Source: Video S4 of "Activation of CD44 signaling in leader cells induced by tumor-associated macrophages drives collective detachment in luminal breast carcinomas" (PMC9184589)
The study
The authors take primary breast cancer cells and tumour-associated macrophages (TAMs) from tumours of MMTV-PyMT mice, let the cancer cells aggregate into multicellular clusters, culture them in gel with or without TAMs, and test what the surface glycoprotein CD44 does in the behaviour of the clusters.

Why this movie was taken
It is the CD44-knockdown condition (sh-CD44 lentivirus), paired with an sh-Control movie. The clusters were premixed with TAMs and embedded in a 3D Matrigel/collagen-I gel. Single panel: transmitted light in grey shows all cells; red is Vybrant CM-DiI, a dye used to pre-stain the TAMs. Time-lapse microscopy, stated as 0 h to 24 h. No clock or scale bar is printed. The methods give a general interval of 30 min, which does not match the 118 frames in the file, so the frame interval is uncertain. The condition is known from the caption and file order, not from a label in the frames.

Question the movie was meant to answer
How do clusters of CD44-knockdown cancer cells mixed with TAMs behave in a 3D gel over a day?

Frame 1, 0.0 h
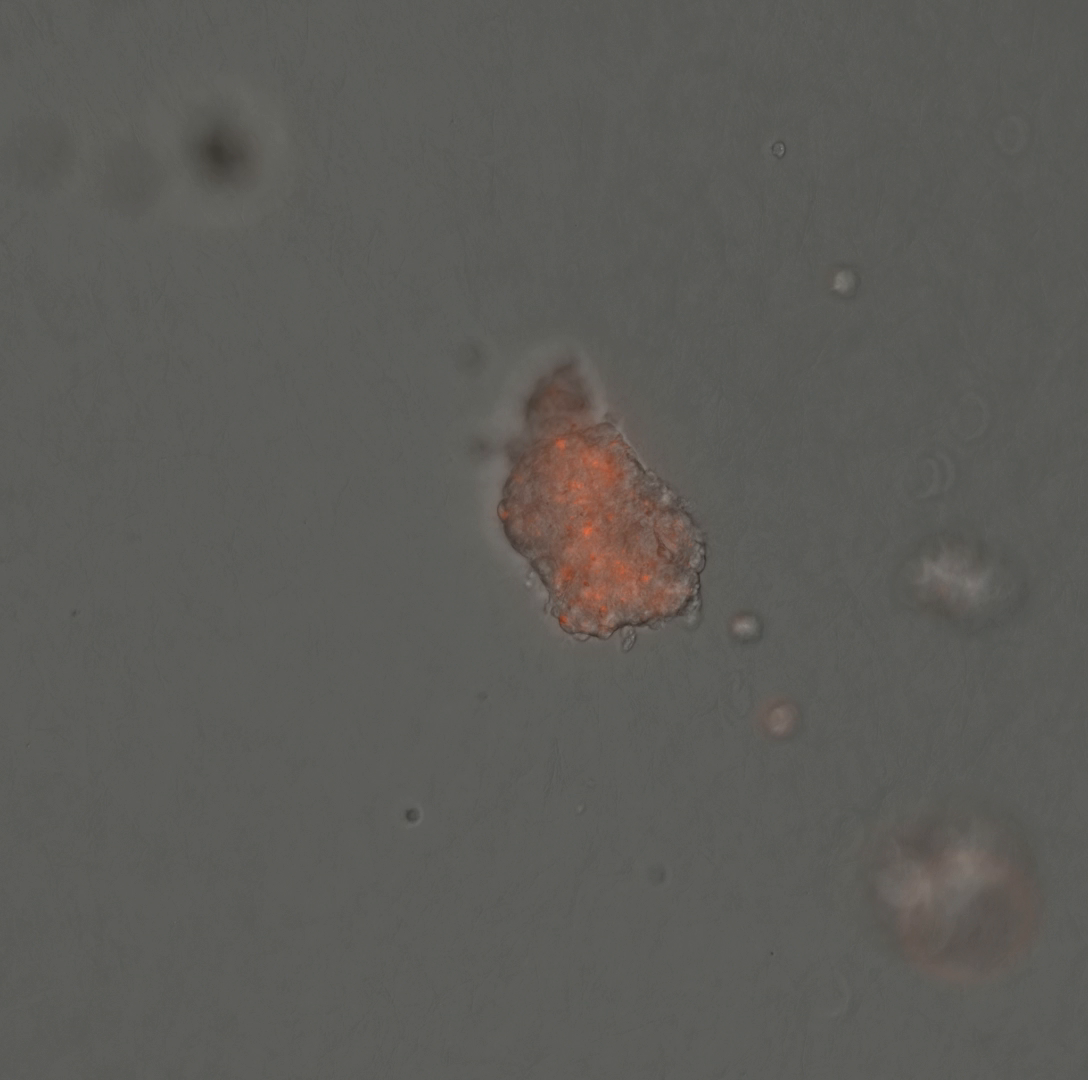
The system is a small piece of rebuilt tumour: mouse mammary cancer cells held together by cell-cell adhesion, with tumour-associated macrophages mixed in, inside a gel of basement-membrane proteins and fibrillar collagen. In other work, PyMT tumour cells facing collagen I can send out invasive strands, and macrophages promote this with growth factors such as EGF and with matrix-degrading proteases. CD44 binds hyaluronan and other matrix ligands, connects to cortical actin through ezrin-family proteins, and can also support contact between tumour cells. Knocking it down tests whether the cluster still coheres, moves, recruits macrophages or invades; only the paired control can assign a difference to CD44.

At the start, the cancer cells and macrophages form one compact, irregular aggregate, with a smaller lobe attached at one end but out of focus. CM-DiI is spread through the mass in bright patches, so macrophages appear to be already incorporated rather than only surrounding it, although overlapping depths and dye transfer prevent counting them. Cells at the margin are rounded, a few are loosely attached, and no invasive strand enters the gel. The cluster has probably not yet gripped the matrix. A few single cells, one faintly labelled, and another blurred labelled aggregate lie nearby.

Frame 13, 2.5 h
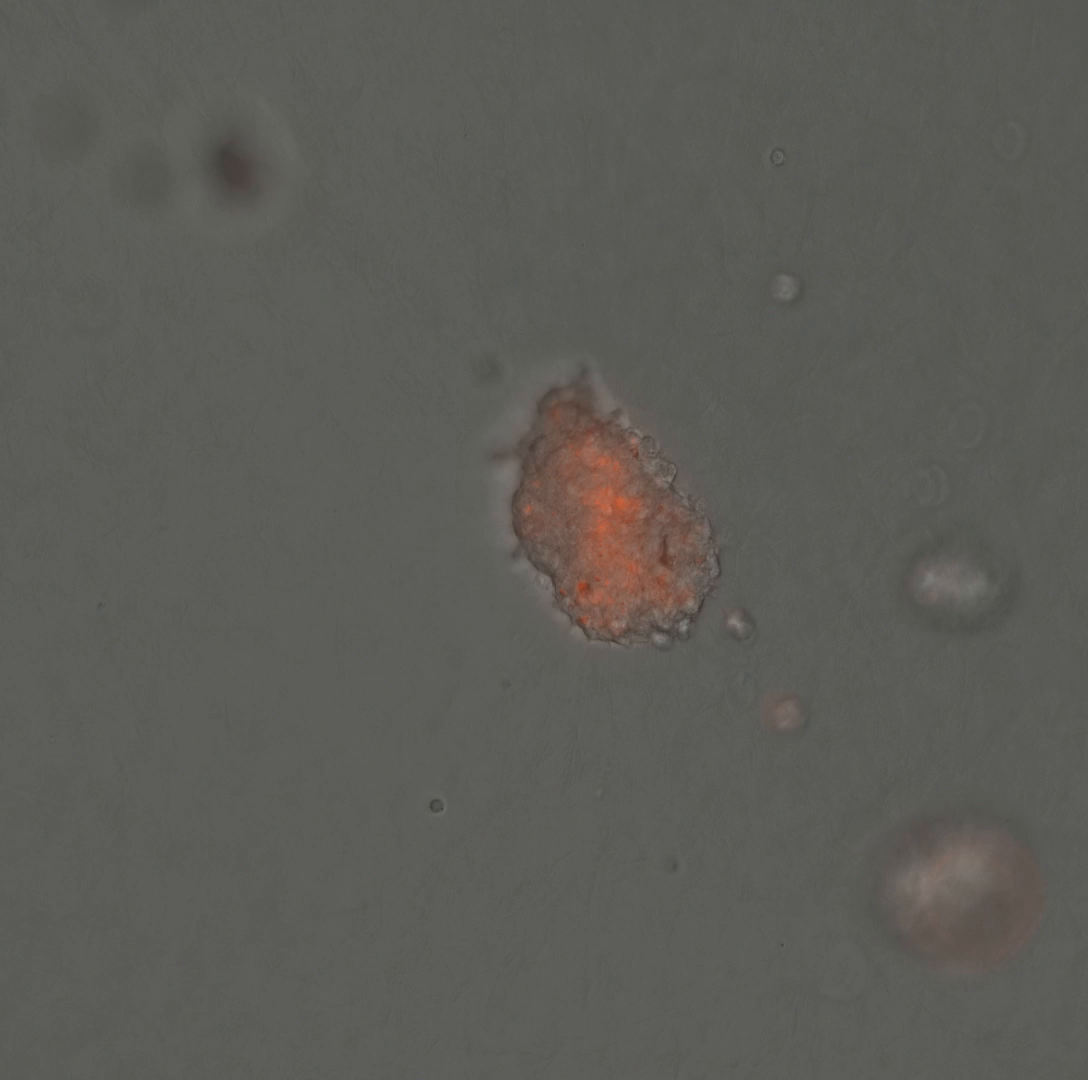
The cluster is drawing its parts together, reshaping without invading. The attached lobe settles gradually against the main mass and the notch between them fills in, giving a smoother, tapered outline. Cell-cell adhesion and actomyosin tension probably drive this, though the lobe also comes into better focus, so some of it may be tilting or rolling. Meanwhile rounded cells become more distinct along one flank, either bulging from weaker contacts or turning into view. CM-DiI stays inside the mass and now looks more concentrated centrally, but that could be a depth change rather than macrophage movement.

Small objects in the gel shift inward from several sides relative to the cluster. This suggests matrix contraction and weakens my earlier guess that the cluster had not gripped the gel, although the whole gel could be shrinking. One apparently unlabelled single cell moves well beyond this drift, mostly late in the interval, so it is probably motile. No multicellular strand has formed.

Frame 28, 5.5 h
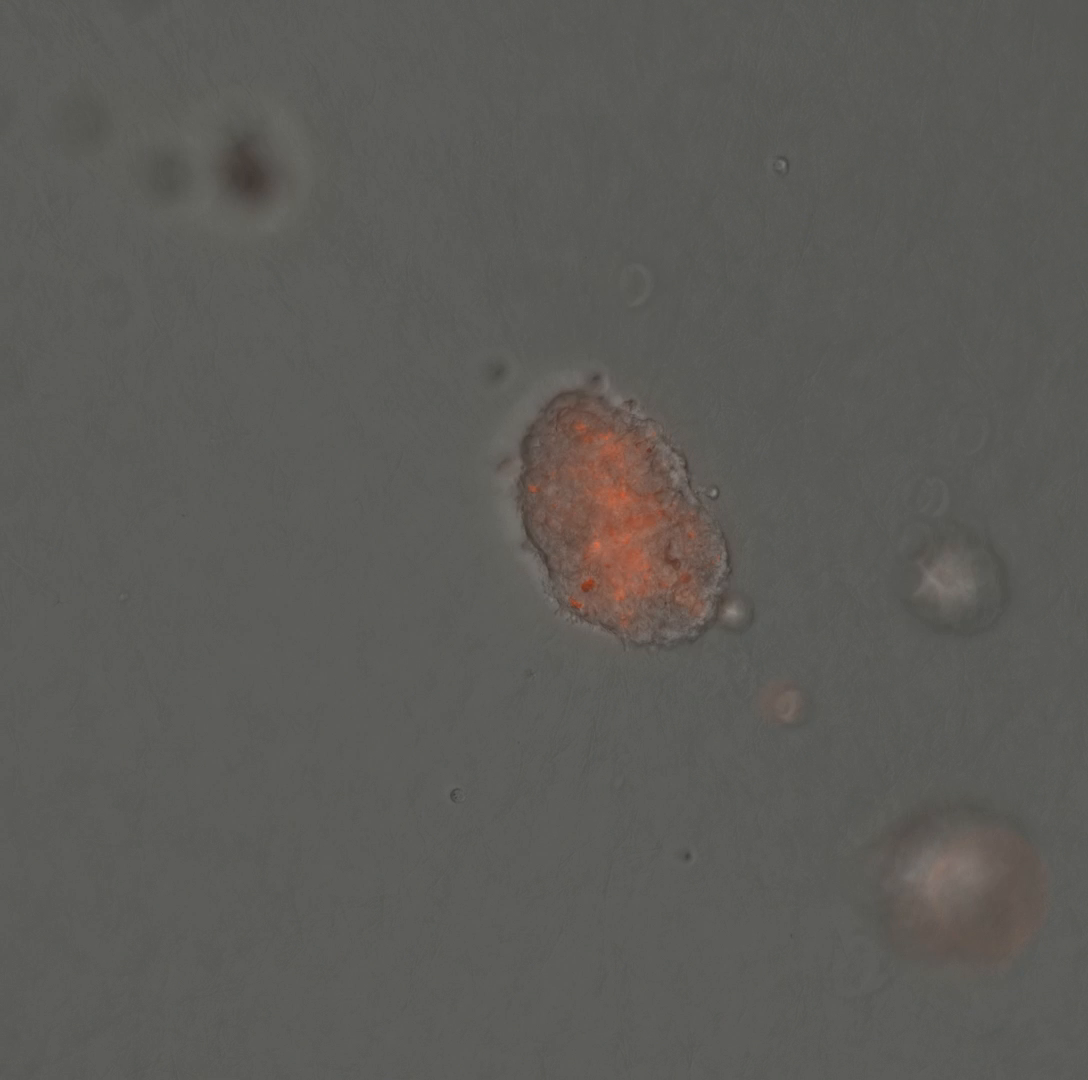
The cluster is rounding off rather than shrinking: the tapered end becomes blunt and the bulging cells along the flank flatten into a smoother margin, mostly by 4.9 h, while its projected area rises by a few per cent. Surface cells have probably strengthened their junctions and cortical tension, so CD44 knockdown has not abolished cohesion here, though residual CD44 is possible. CM-DiI-labelled macrophages remain inside, with no visible exit.

One flank extends a thin process into the gel, clear at 3.1 and 3.7 h but gone by 4.3 h. A cell probably probed the matrix without leading others out; its type is unclear. Higher on the same flank a small rounded body pushes out at 4.3 h and is still tied to the margin by a thin stalk at 5.5 h, so it is probably a bud or bleb rather than a freed cell.

Objects in the gel keep converging on the cluster from several sides, supporting continued matrix contraction. The nearby single cell now touches the margin, but its labelled neighbour shifted similarly, so it was probably largely carried there. The motile unlabelled cell appears to have travelled much farther and left focus.

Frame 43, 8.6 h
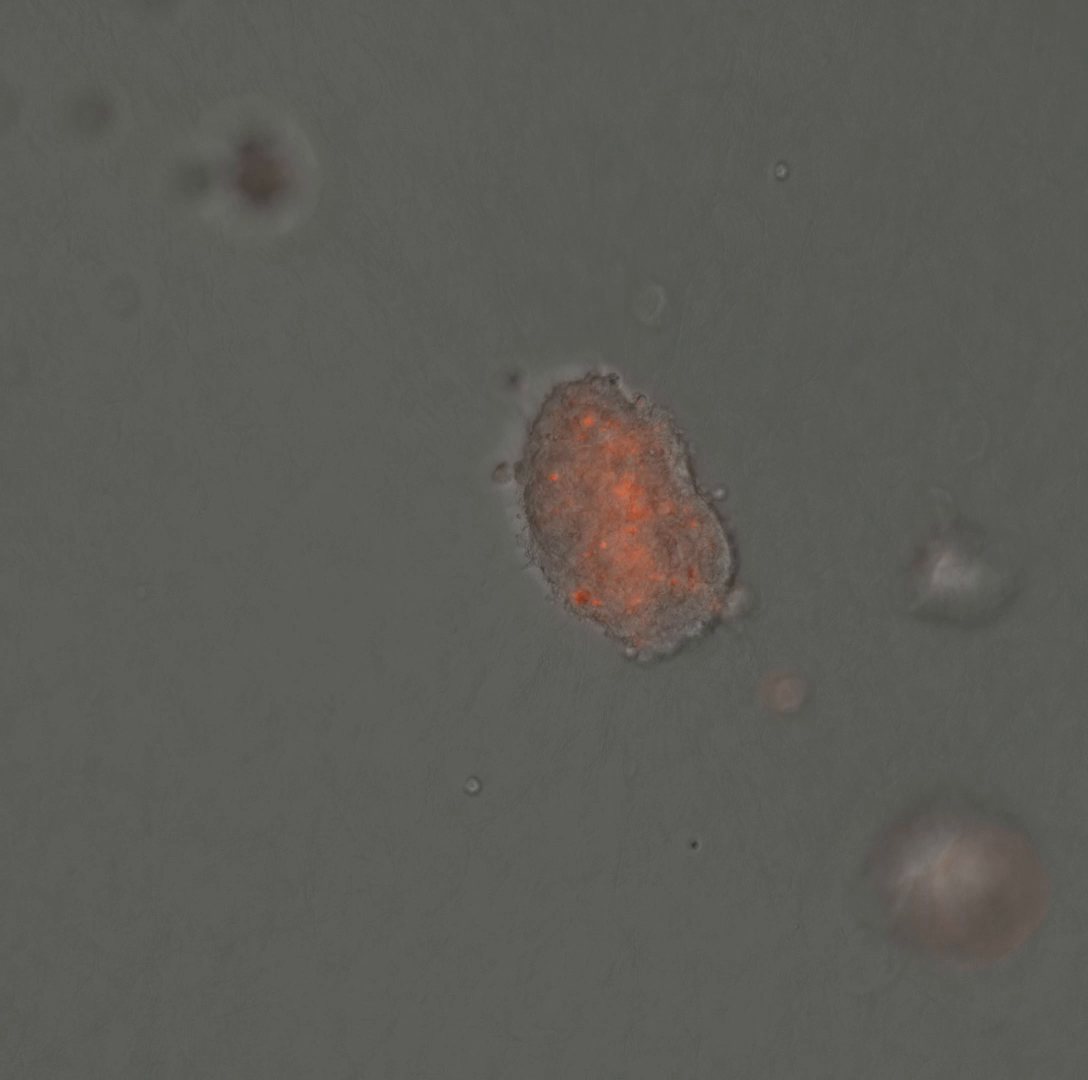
The cluster has finished rounding and now lengthens slightly along its long axis, with its two ends only about a twentieth farther apart and little change in width. Traction on the surrounding collagen or cell rearrangement could do this, though tilting or a focal shift could contribute. Marginal cells form small bumps at both ends, and a short projection appears at one end around 7.4 h without extending into a strand. Cohesion still dominates over invasion.

Small objects in the gel continue to converge on the cluster from several sides, so contraction probably persists. The cell touching the margin stays attached and partly overlaps it, without clear incorporation.

CM-DiI changes from a broad central band to more discrete bright spots, all still within the mass. Macrophages may be redistributing or concentrating dye in endocytic vesicles, but a shift in focal depth fits too; no labelled cell visibly leaves. A neighbouring aggregate becomes more angular, suggesting that it may also be reshaping, although it is out of focus.

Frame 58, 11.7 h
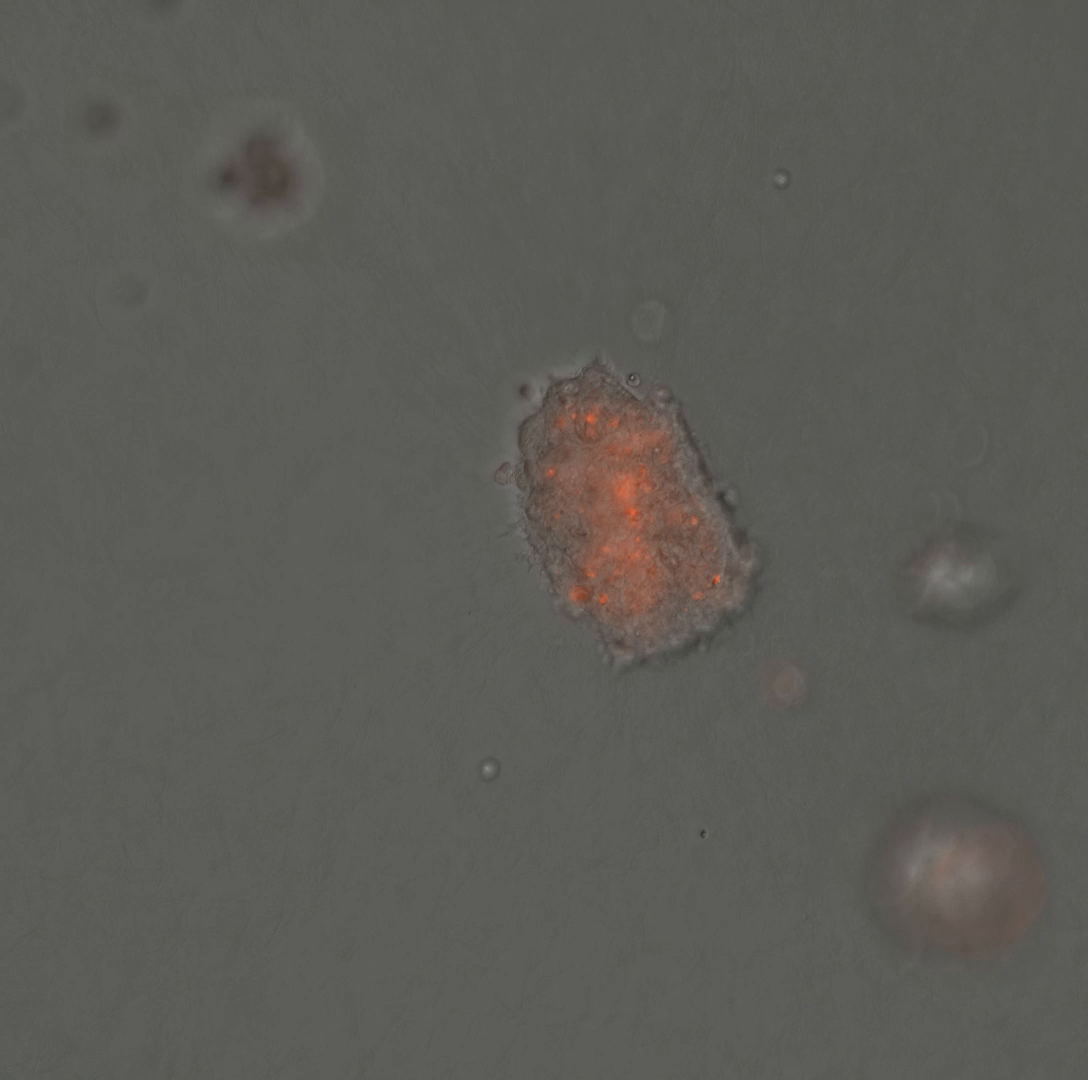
The cluster is shifting from rounding up to reaching into its surroundings: its smooth margin becomes angular, and marginal cells now project into the gel. The cell touching the flank loses its separate rounded outline between about 9 and 10.3 h, and short spikes and a broad corner replace it. It has probably spread and joined the mass, though it may be hidden by spreading neighbours. At the lower end a knob pushes out at 10.5 h, sharpens into a pointed process by 11.1 h and is largely withdrawn by 11.7 h, another trial rather than a stable front. Fine spikes line the opposite flank, and the upper end sharpens late.

Small objects in the gel still move inward, at much the same pace as before these protrusions appeared, so traction does not depend on visible processes. Actin-driven protrusion now adds new contacts to gel already under tension. CD44-knockdown clusters can therefore still engage the gel here, but no multicellular strand has formed.

Most CM-DiI stays inside, but a small labelled spot moves out into the lower process and falls back as it withdraws, and another shifts outward with the corner. A macrophage could have made or entered that process, although dye transfer to a cancer cell is possible. A distant aggregate draws its satellite body closer.

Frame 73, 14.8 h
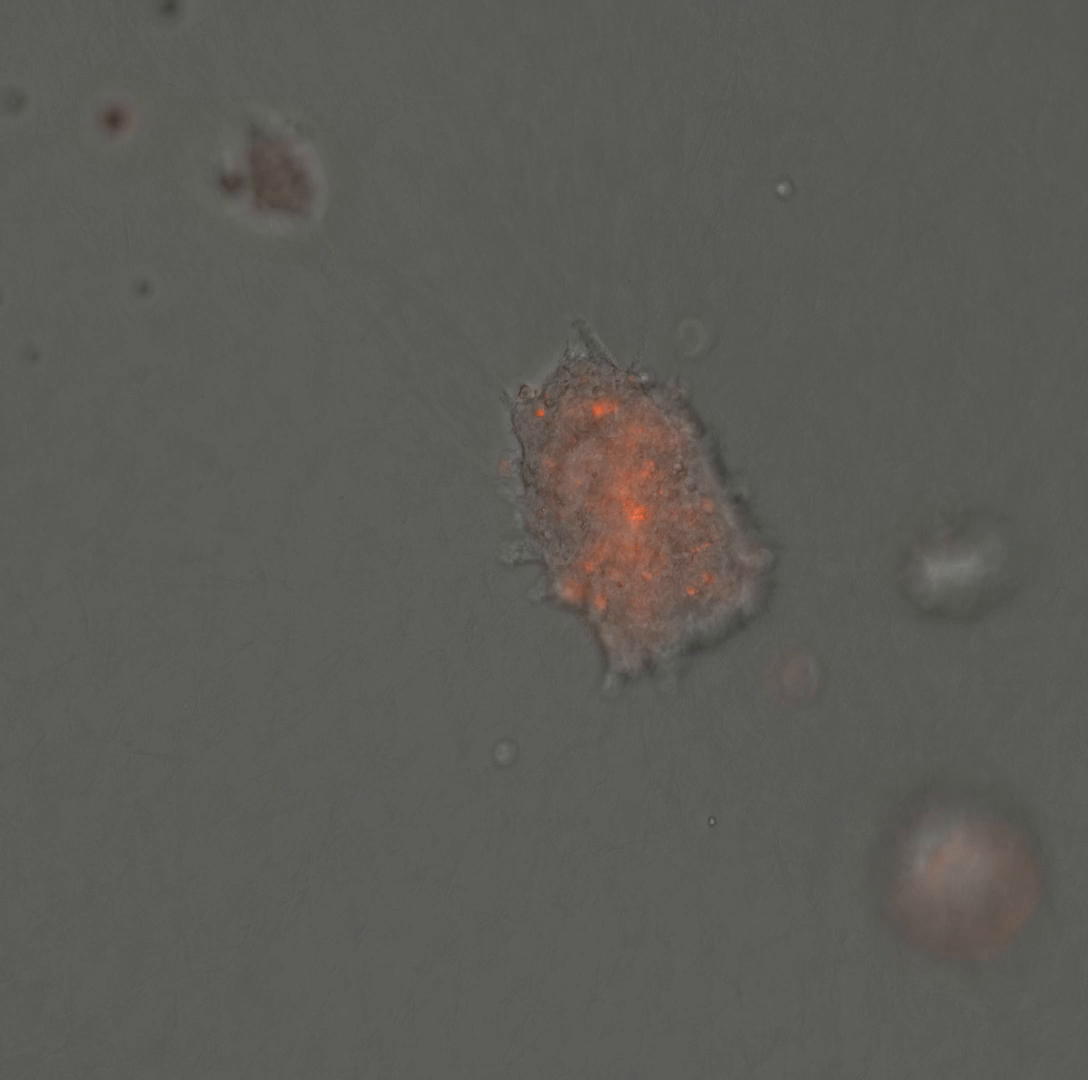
The cluster has moved from occasional probing to gripping the gel at several points. The upper end bears spikes by 12.3 h, and by 12.9 h processes also project from the lower end and one flank; the upper one becomes forked and lengthens until 14.8 h. The lower outgrowth first appears as a blunt lobe, sinks back by 14.2 h and is replaced by a broad tapered corner with fine tips, so cells are probably remodelling these contacts by actin polymerisation and retraction.

Faint lines run from the upper end and neighbouring corner into the gel, some toward the distant aggregate, which also becomes more pointed. They are probably collagen fibres aligned by tension. Objects above, below and to either side still converge relative to the cluster, supporting actomyosin-driven contraction.

CM-DiI remains mostly inside and the forked upper process looks unlabelled, favouring cancer cells as its source. The lower lobe, however, carries a faint labelled spot at 12.9 h, and a labelled patch lies near the base of the flank processes, so macrophages may contribute at those sites. CD44 knockdown has not prevented matrix engagement, but no multicellular strand has followed these leading processes.

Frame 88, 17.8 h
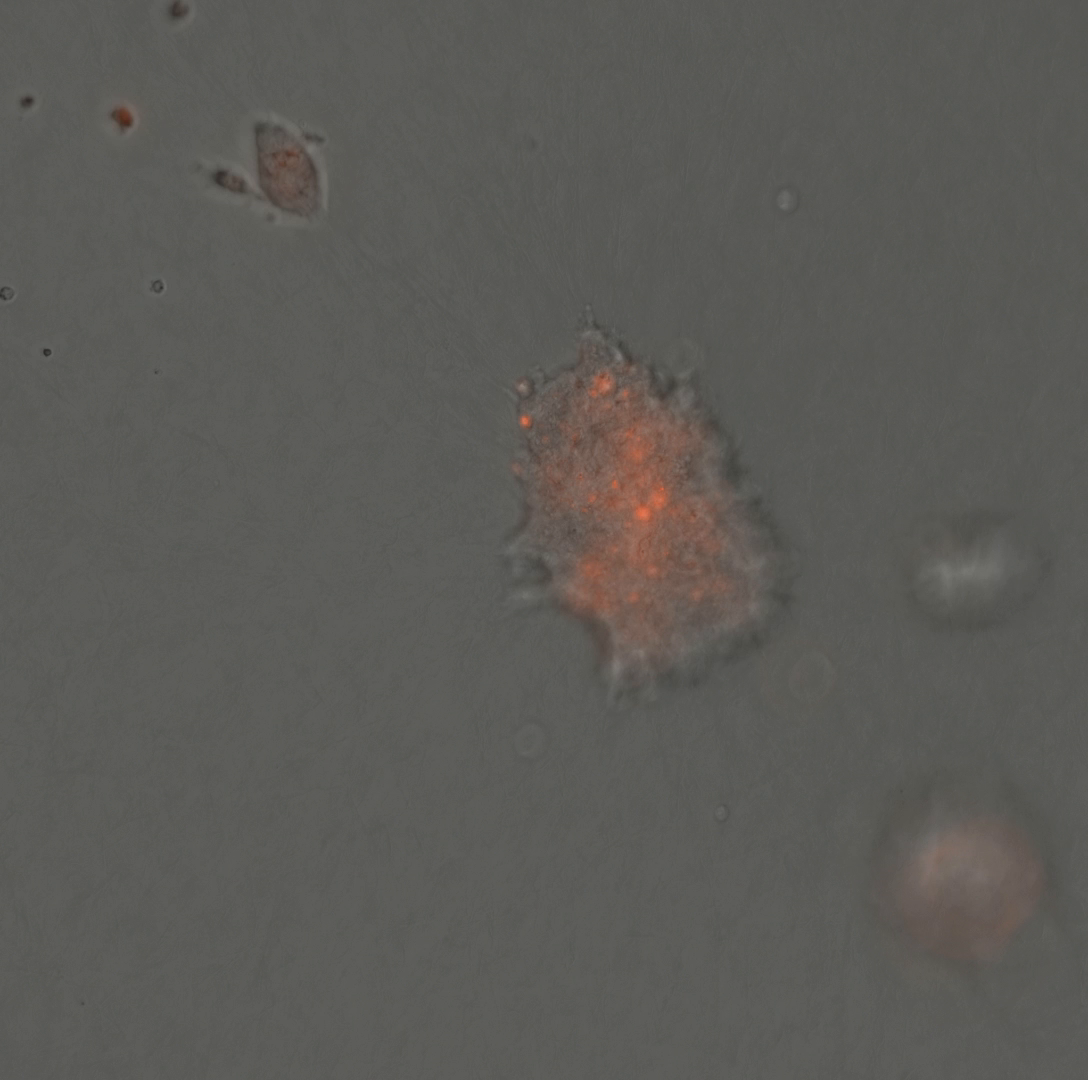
The cluster keeps spreading into the gel as a cohesive mass, and at its upper end cell material now fills in behind a leading process. The slender fork of 14.8 h becomes a broad, granular bulge with a fine tip from about 16 h, probably because actin-driven protrusion is followed by forward movement of the cell body. More spikes also fringe both flanks. This is a short advance, not yet a multicellular strand.

Faint CM-DiI enters the base of this bulge, and a bright spot that lay just inside the adjacent corner moves out to its margin. Macrophages or their dye-laden vesicles may therefore be reaching the edge, so these protrusions need not be purely cancer-cell-driven, though focus is also drifting.

The gel still shortens along both axes, somewhat more along the cluster's long axis. Sideways, material on the distant aggregate's side moves inward faster than the cluster, while the opposite side barely moves relative to it, so the pull is uneven. The distant aggregate turns spindle-shaped, and its satellite stretches from about 15.4 h into an elongated, tailed body. Its sharper focus exaggerates this, but these cells are probably spreading along tensed fibres too.

